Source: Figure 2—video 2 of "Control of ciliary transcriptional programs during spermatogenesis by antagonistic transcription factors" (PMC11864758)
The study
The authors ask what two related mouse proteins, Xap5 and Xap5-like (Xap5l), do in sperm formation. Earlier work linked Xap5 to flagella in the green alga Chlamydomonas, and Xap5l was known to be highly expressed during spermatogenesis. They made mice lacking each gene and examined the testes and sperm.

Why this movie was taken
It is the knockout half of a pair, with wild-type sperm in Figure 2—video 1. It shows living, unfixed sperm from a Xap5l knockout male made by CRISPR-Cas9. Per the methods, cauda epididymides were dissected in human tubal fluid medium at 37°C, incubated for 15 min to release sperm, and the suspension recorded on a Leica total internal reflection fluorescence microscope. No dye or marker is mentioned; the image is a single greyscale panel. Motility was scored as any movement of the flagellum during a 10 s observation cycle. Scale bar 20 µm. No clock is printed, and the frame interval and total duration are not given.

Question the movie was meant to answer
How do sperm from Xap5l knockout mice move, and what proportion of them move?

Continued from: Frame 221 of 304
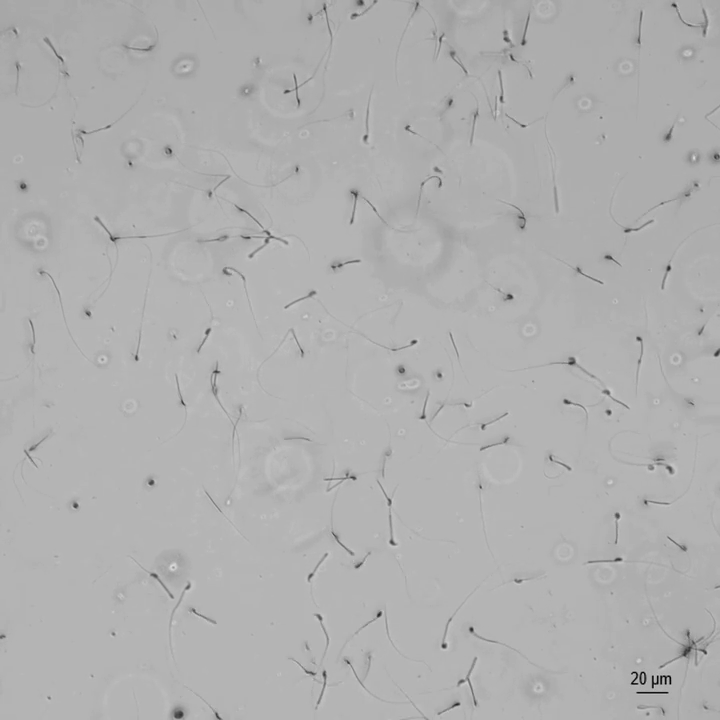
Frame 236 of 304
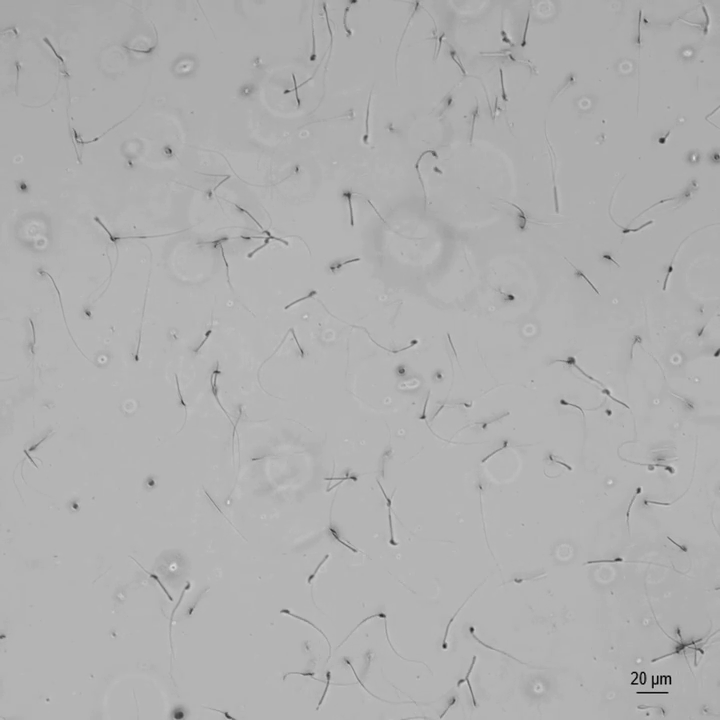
The active knockout sperm keep cycling without obvious fading since the earliest frames, so their axonemes still have working dynein and enough ATP, though the unknown duration limits any claim about endurance. In the lower right half, the sperm that left the cluster swings its midpiece from upright to nearly level and back, while its head weaves and ends about 20 µm away beside a neighbour. Its tail trails, so these large proximal bends give some thrust but an unsteady heading.

Elsewhere, a hooked sperm left of centre opens out as its head shifts roughly 15–20 µm upward into a group. Another, above centre, advances its hooked head a similar distance past a small dark body that stays put. The principal piece beyond the dark junction extends and folds repeatedly while the rod opposite stays fixed, and near the bottom centre a full-length sperm unfolds and swims about 20 µm clear of a group of anchored cells.

Most others, including full-length cells, hold their posture, so none of the inactive majority has clearly resumed beating, as a long pause would predict.

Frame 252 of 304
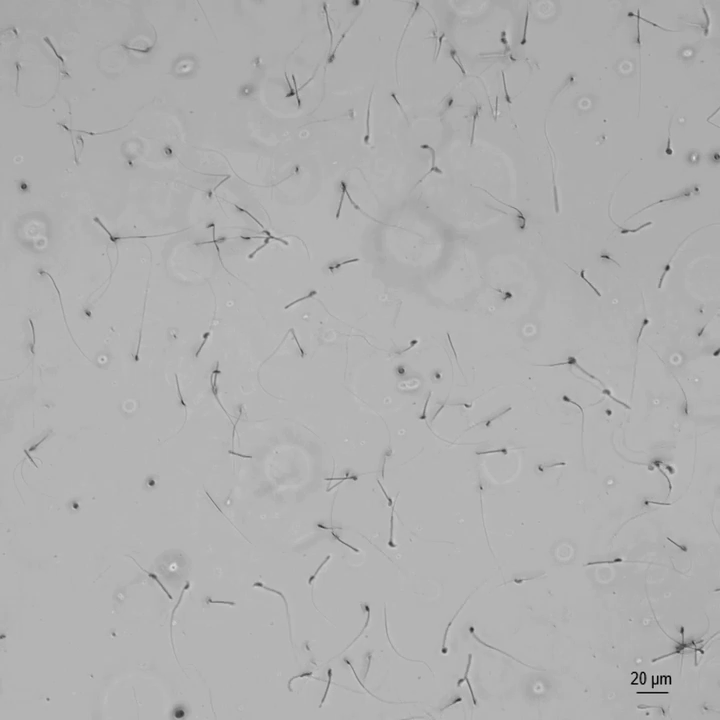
The motile knockout sperm also swim in depth, so their beat is three-dimensional and one focal plane samples only part of it. Above centre, a blurred spot sharpens into a head with a trailing flagellum and moves about 20 µm away, swinging as it goes. Below it, the hooked sperm opens out and rehooks, its midpiece pivoting beside the small dark body, and makes almost no headway; contact there probably slows it for the moment.

Near the bottom, the sperm that swam clear of the anchored group weaves head-first another 20 µm or so with its tail behind. The cells it left keep bending where they are, so free and anchored beating lie side by side.

On the left, a hooked midpiece curls and straightens, another swings, and a rod turns into focus, so motility there is less sparse than I implied. Full-length neighbours among these cells still keep their posture, which again fits a cell-to-cell difference in function.

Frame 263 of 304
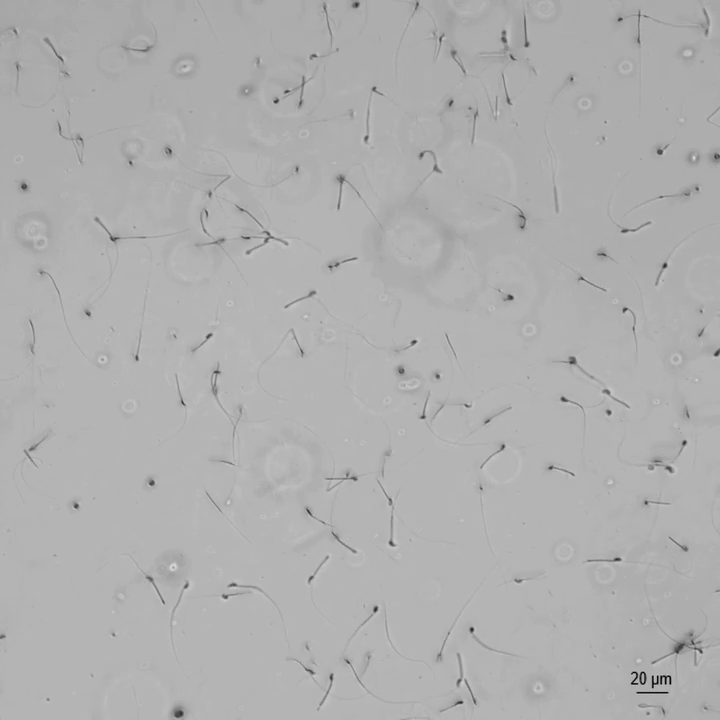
The motile knockout sperm repeat whole bending cycles within this short interval, so their dynein still releases and remakes a bend rather than locking the flagellum in one curve. Above centre, the hooked sperm opens nearly straight beside the small dark body and then hooks again to the same side, one cycle in about 11 or 12 frames. In the left-hand group, a curled midpiece does the same. Toward the bottom left, a full-length sperm swings its head to one side, back and out again, ending about 17 µm farther on.

At the knot on the right, the sperm that left the cluster swims straight through: its head and midpiece go from hanging among the knotted cells to upright beyond them, a shift of about 20 µm. Toward the upper right, a dark head moves slowly on with little of its tail in focus, probably because the cell is tilted out of the focal plane.

Many full-length sperm still do not change shape. However, slow or intermittent movers keep appearing, and "minority" was an impression, not a cell-by-cell count; "any movement" scoring could give a higher motile fraction than I implied.

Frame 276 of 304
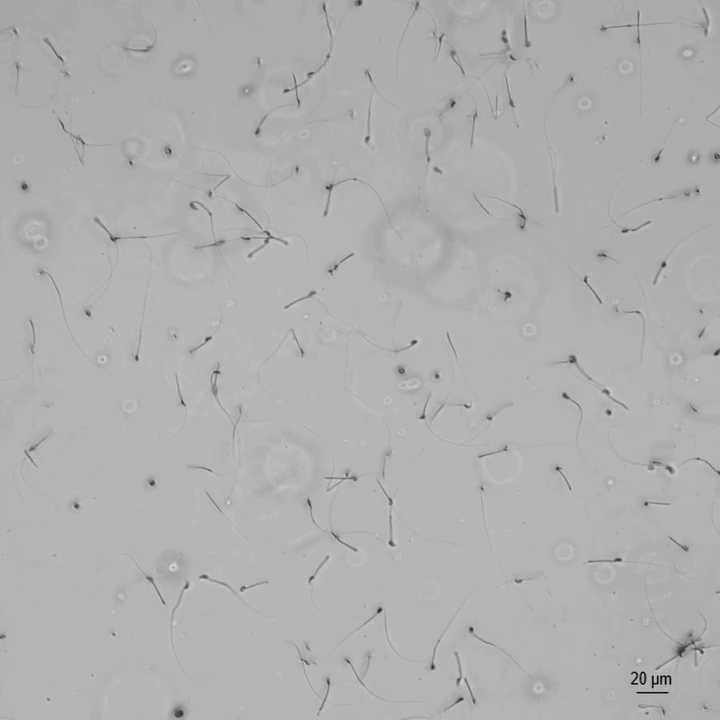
The motile knockout sperm cycle regularly between bent and straight, so their dynein activity still turns on and off in a repeating sequence. Above centre, the hooked sperm opens nearly straight, hooks again to the same side and reopens, each cycle taking about 12 frames with smooth steps between. In this stretch its proximal bend is one-sided, so switching across the axoneme is not yet shown for this cell. It has also cleared the dark body and begins to advance again. The unknown frame interval still prevents a rate in hertz.

In the central pair, the beating partner arches its midpiece, the bend appears to pass into its thin tail, and it straightens and arches again while the rigid rod keeps roughly its direction and is carried along.

Near the bottom left, one sperm shifts its head about 20 µm away from its paired neighbour, tail trailing. On the right, the sperm that passed through the knot swims on toward the edge of the field. Several full-length left-hand cells stay fixed through these cycles, strengthening the case that they are immotile.

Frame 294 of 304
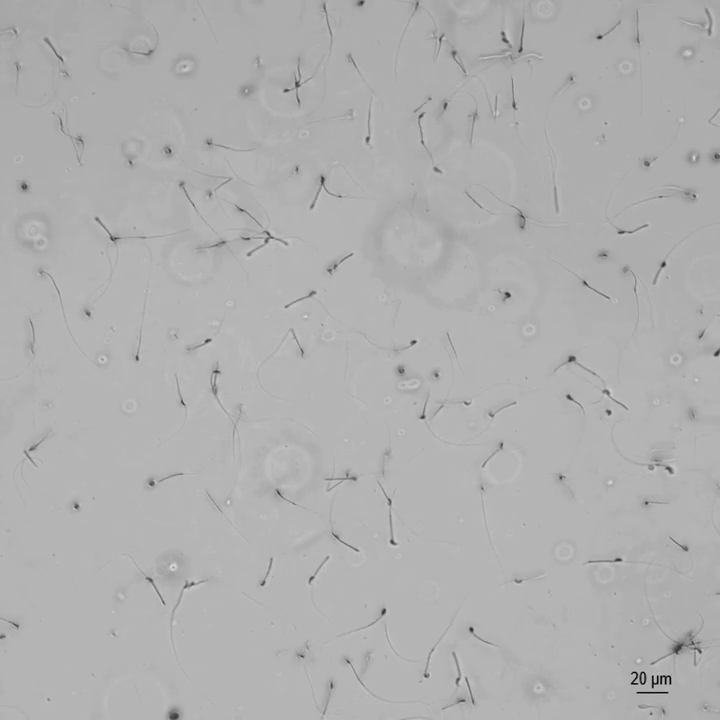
The motile knockout sperm are bending to both sides rather than repeating a one-sided curl, as expected if dynein activity switches across the axoneme. Above centre, the sperm beside the small dark body hooks its head one way, then the opposite way, before straightening, and it moves about 10 µm beyond that body, so contact there no longer slows it. In the central pair, the beating partner repeats its curve about the junction while the rod stays stiff, and a hooked left-hand neighbour straightens, curls and straightens again, moving on about 15 µm.

Some force becomes clear travel: a sperm left of centre near the top first dips its head, then turns and moves it about 30 µm net, with its tail trailing. In the lower left half, a rod swims about 20 µm to meet a round body.

Several full-length sperm on the left remain unchanged, so late in the movie this knockout still mixes working and inactive flagella. The true proportion needs cell-by-cell scoring, and any deficit needs the wild-type comparison.

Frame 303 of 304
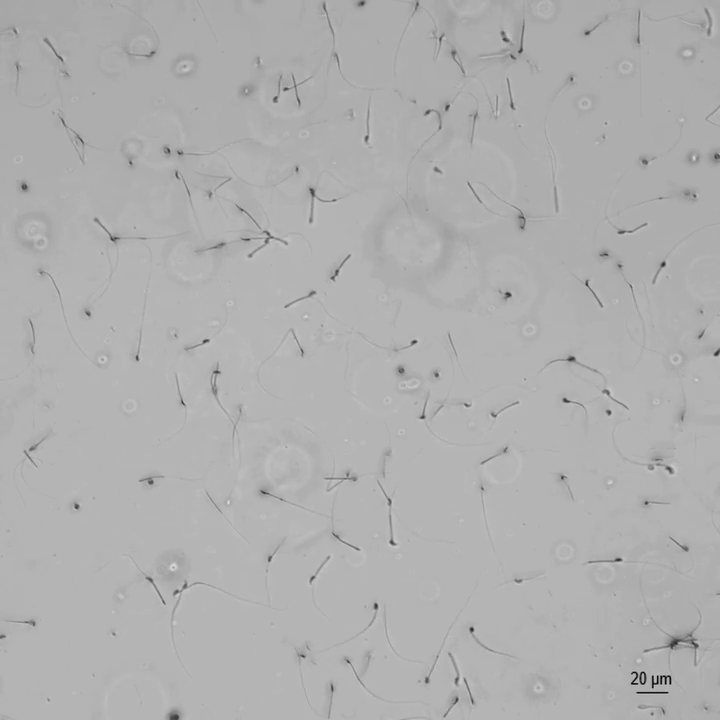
The motile knockout sperm are still completing bending cycles as the movie ends, so they show no sign of running out of ATP or of dynein locking on one side. Left of centre, the hooked flagellum curls tightly behind its head and then straightens almost to its starting shape. In the central pair, the beating partner swings to the other side of the junction and back while the rigid rod stays roughly in place. Above centre, another sperm goes from straight to a hook on one side and then to the opposite hook, confirming two-sided bending.

Thrust also persists: toward the upper left, a sperm advances its head about 18 µm, yawing, until it lies beside a round body. In the lower left, a short profile opens into a long tail.

Meanwhile, a full-length sperm on the left and another at upper right keep their shapes through these cycles. Losing XAP5L therefore leaves some functional flagella among apparently immotile ones. Whether the immotile fraction exceeds wild type, and whether misassembly, energy failure or death causes it, needs counts, the paired control, ultrastructure and viability tests.

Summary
Mouse sperm swim when dynein slides the axoneme's microtubule doublets, first on one side and then the other, using ATP from midpiece mitochondria and glycolysis in the principal piece (PMC9445201). In this Xap5l knockout, sperm reach the cauda, so some complete spermatogenesis. From the first comparison (frames 1–29), actively bending flagella lie among many that hold their shape. At least fifteen active cells travel, some far: sperm left of centre, below the centre and toward the upper right each gain 220–250 µm net over the movie. One sperm has its head held against a cluster (frames 9–66), pulls out (66–79) and then swims to the edge of the field by frame 276, passing several neighbours. Others stay attached and only pivot. Bending cycles take about 11–15 frames and continue to the end, on both sides in one cell (276–303), so dynein and ATP supply have not failed in these cells. Several full-length sperm on the left keep nearly the same posture from frame 1 to 303. XAP5L is therefore not strictly required for a working flagellum, but why the others are still remains unknown. No clock is printed, so times are frame numbers; if 304 frames span the 10 s scoring cycle, the long swimmers average about 22–25 µm/s and beat at 2–3 Hz, but the file does not establish this.

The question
The movie largely answers it for this sample. Most Xap5l knockout sperm show no detectable flagellar movement (compare 1, 155 and 303). Of those that move, the majority make headway with large, yawing bends, and a smaller number beat in place because they are attached. Scored as dark outlines rather than cells, about 10–20% changed place or shape within 30 frames, against 60–80% in the wild-type movie by the same measure. So motility is clearly lower here than in the control. The numbers are rough: outlines include round bodies, clumps and detached parts, slow movers are missed, some wild-type cells drift, and each movie is one field. "Any movement" scoring of cells would give a somewhat higher motile fraction. A reliable proportion needs 10 s scoring across animals and fields.

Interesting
1. Full-length sperm beside beating cells stay rigid throughout. This could reflect variable axoneme assembly, energy failure or death after release. I am fairly sure of the split, unsure of its cause. Viability staining, ATP assays, demembranation with ATP reactivation and electron microscopy of sorted cells would separate these.

2. Many short rods look like hairpin sperm, with the flagellum folded back at the end of the midpiece: the hooked head and the emerging tail share one end and the other is blunt. Some swim fold first (139–205). In Odf4 mutant mice, hairpin sperm keep a large cytoplasmic droplet, have a motionless midpiece and progress backward (PMC9941515), so incomplete epididymal maturation or poor volume control is possible here. Confidence is moderate for the fold, low for its cause, and I have not compared its frequency with wild type. Head, mitochondrial and annulus markers, varied osmolarity and matched counts would test this.

3. Attachment hides propulsive ability. The cluster sperm swam as soon as its head came free, and near the centre a beating sperm appears to drag a rigid one joined at the head, about 100 µm along a curved path. Confidence is high for the first, moderate for the second. Non-stick, deeper chambers and tracking of single sperm would show how much restraint lowers progress in the population.

